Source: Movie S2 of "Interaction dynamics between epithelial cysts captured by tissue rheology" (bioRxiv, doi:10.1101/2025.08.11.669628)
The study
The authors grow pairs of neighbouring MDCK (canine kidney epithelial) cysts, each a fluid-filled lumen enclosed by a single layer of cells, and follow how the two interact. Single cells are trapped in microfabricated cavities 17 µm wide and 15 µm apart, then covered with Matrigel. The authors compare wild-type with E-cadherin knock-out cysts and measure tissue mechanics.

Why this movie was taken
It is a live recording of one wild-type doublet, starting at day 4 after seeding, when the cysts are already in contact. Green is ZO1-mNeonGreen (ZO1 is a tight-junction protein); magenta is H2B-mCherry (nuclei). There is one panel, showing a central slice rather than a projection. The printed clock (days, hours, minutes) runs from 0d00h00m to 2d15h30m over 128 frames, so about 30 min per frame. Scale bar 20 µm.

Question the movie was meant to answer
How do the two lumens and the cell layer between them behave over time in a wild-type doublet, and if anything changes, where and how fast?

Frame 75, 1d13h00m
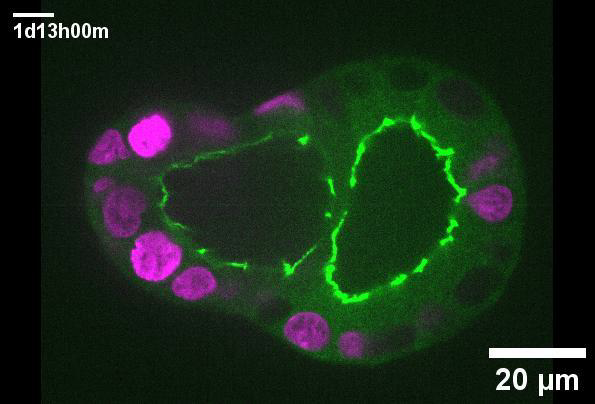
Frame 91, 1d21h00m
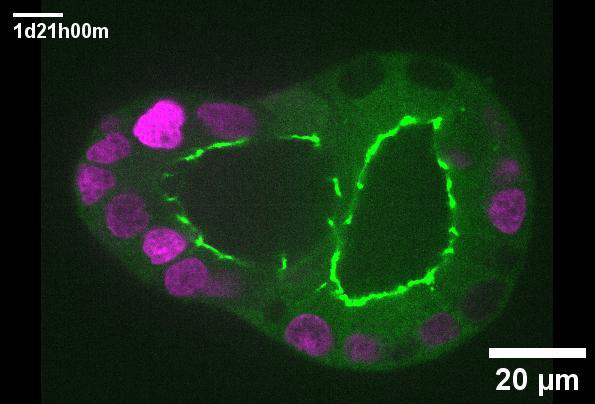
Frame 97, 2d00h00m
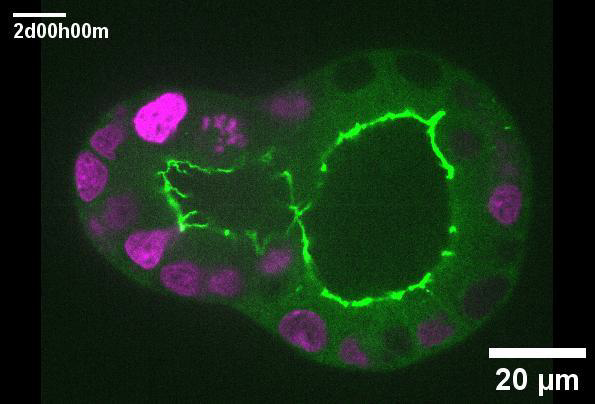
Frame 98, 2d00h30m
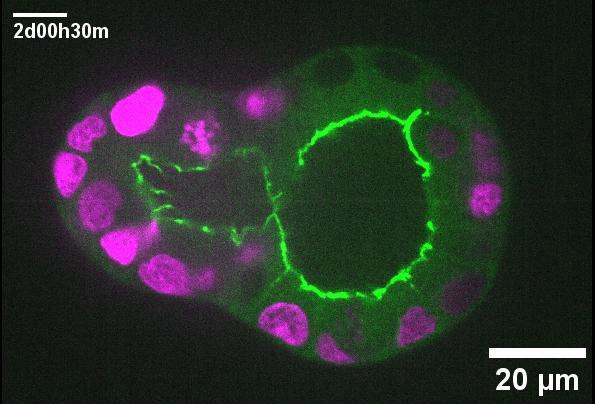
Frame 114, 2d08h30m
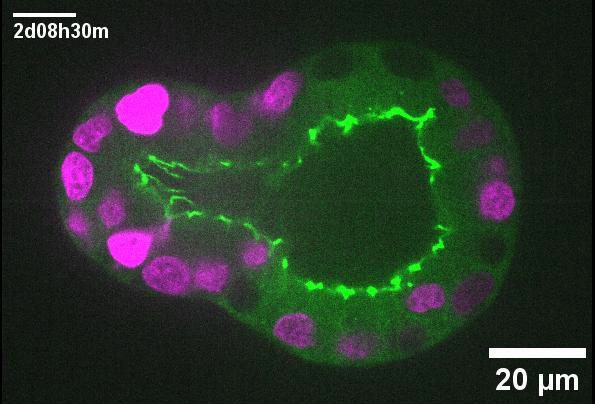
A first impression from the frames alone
The cysts' opposing ZO1 lines converge into Y, X and two-branch figures before the line parts. Seen: two ZO1 lines that stayed separate for a day and a half touch at times from 1d15h00m, join at 1d21h30m, form an X by 2d00h00m, then become two branch points about 3 µm apart linked by one line at 2d00h30m. The link weakens and parts by 2d01h30m, in the same place. Established: an X that resolves into two linked vertices resembles a neighbour exchange in a junctional network. Inference: cells from the two cysts may first form one shared junctional network, so that fusion proceeds by an exchange-like topological change and then loss of the shared junction, rather than by a simple tear through two back-to-back layers.

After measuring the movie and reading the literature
Fluid seems to shift before the wall parts
In one pair of touching cysts the junction lines form a cross that splits in two before the wall parts, but the smaller cavity had already shrunk and the larger one swollen about 2 hours before the cross, so the cross is more likely a late view of a hole already open elsewhere than the step that starts fusion.

Two MDCK cysts share a thin wall. Fusion needs a hole in it; the question is whether the ZO1 lines on its two faces first merge into one network and exchange neighbours. This is one fusion in one section, and the deciding tests (z-stack, dye, cell markers) cannot be run on it.

The shapes the first reader described are real. The lines meet in a Y, form an X by 1d23h30m-2d00h00m, then an upper and a lower V joined by one line about 3 µm long, gone by 2d01h30m. The dimmest point of the connecting path falls from 115 to 68 over frames 98-101. The sequence is less clean than described: the lines nearly touch from about 1d05h30m, the knot leaves the lower line at frame 94, and the change from X to two vertices falls on an imaging restart.

An earlier event undercuts the exchange reading. Between 1d21h00m and 1d21h30m the left lumen's section drops from 644 to 374 µm² and the right grows from 517 to 779 µm² (sum 1160, then 1154). The watershed measure agrees in direction, with a sum falling 10%, and no other step over frames 50-104 comes close. The image does not shift and left nuclei correlate at 0.95, but the top-right tissue at only 0.82. By eye the left lumen retreats on all sides and its ZO1 lining wrinkles, as in a laser-drained cyst.

I infer that a hole opened outside this plane by 1d21h30m and fluid passed to the larger lumen. The X and paired Vs, 2-3 h later, would be the hole's edge or a last strand; any such hole turns left and right arcs into upper and lower rims. Against this: no hole is seen at frame 92, the ZO1 path in plane is continuous until frame 99, lumen haze does not equalise, and total section falls 11% by frame 97. A bulging wall without connection is not excluded.

The paper shows this movie in Fig. 2H, including the X, with its initiation arrow at 01:15, and describes slimming, thinning and hole nucleation. I found no discussion of vertices. It calls luminal volume changes negligible, which sits uneasily with this doublet only. The same group reported one lumen growing as its neighbour shrinks before MDCK lumen fusion (PMC12238380), so the kind of event is known. None of three other movies opened contains a fusion.

Dye in one lumen would settle it: the exchange reading predicts no transfer until the link parts; the hole reading predicts transfer at 1d21h30m.

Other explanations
1. Exchange-like change in a shared junction network as the step before opening (first reader). For: X and two linked vertices do appear, and the ZO1 path is continuous until frame 99. Against: the lumen change precedes the first X (frame 96) by 2 h; X-to-two-vertex falls on an imaging restart; the order is not clean (frame 94); cell neighbours cannot be identified. About 10%. A local reconnection inside a residual strand, after connection, is not excluded.
2. Hole already open in this plane at 1d15h, at the Fig. 2H arrow. Against: lumen sections steady in frames 80-91 and ZO1 continuous. About 5%.
3. Partition bulged left without connection, with left lumen gaining in z. For: no in-plane gap at frame 92. Against: left lumen retreats on all sides by eye. Not testable without z. About 15%.
4. Focus change at frame 92. For: top-right green correlation 0.82, below the 0.86 of a real restart. Against: no shift, left nuclei 0.95, the same nuclei in view. About 7%.
5. Left lumen leaked outside. For: total section declines 11% over frames 92-97. Against: the right gains the matching area in the same interval. About 3%.

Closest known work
Nearest: PMC12238380 (Lu et al. 2025, same group; opened, passages read). Same: MDCK lumens fuse by breaking the junctions separating them; one lumen's index rises while its neighbour's falls before fusion; luminal pressure (about 65 Pa) is argued to drive it; ZO1/2 loss speeds fusion. Differs: lumens inside one multicellular cyst, imaged with E-cadherin and podocalyxin. Left as new: the abruptness (one 30 min frame), in a doublet of two separate cysts, and the ZO1 figures that follow it, all in one example.
Not opened, search openings only: PMC8380458, PMC11550478 (Rasip1, vessel anastomosis and lumens), PMC4401649 (vessel pruning): junction remodelling in blood vessels.

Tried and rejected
Lumen haze as a mixing tracer: did not equalise, but is dominated by out-of-focus tissue light, and the left ROI touched tissue after frame 93. Watershed areas leaked outward on the left lumen before frame 92, so a ray-to-first-crest measure was preferred. Row-wise crest spacing was too sparse near the knot for a gap curve. Path minimum never reaches lumen level soon after the gap is plain, so only its relative fall was used; left-wall thickness was judged by eye, not measured.

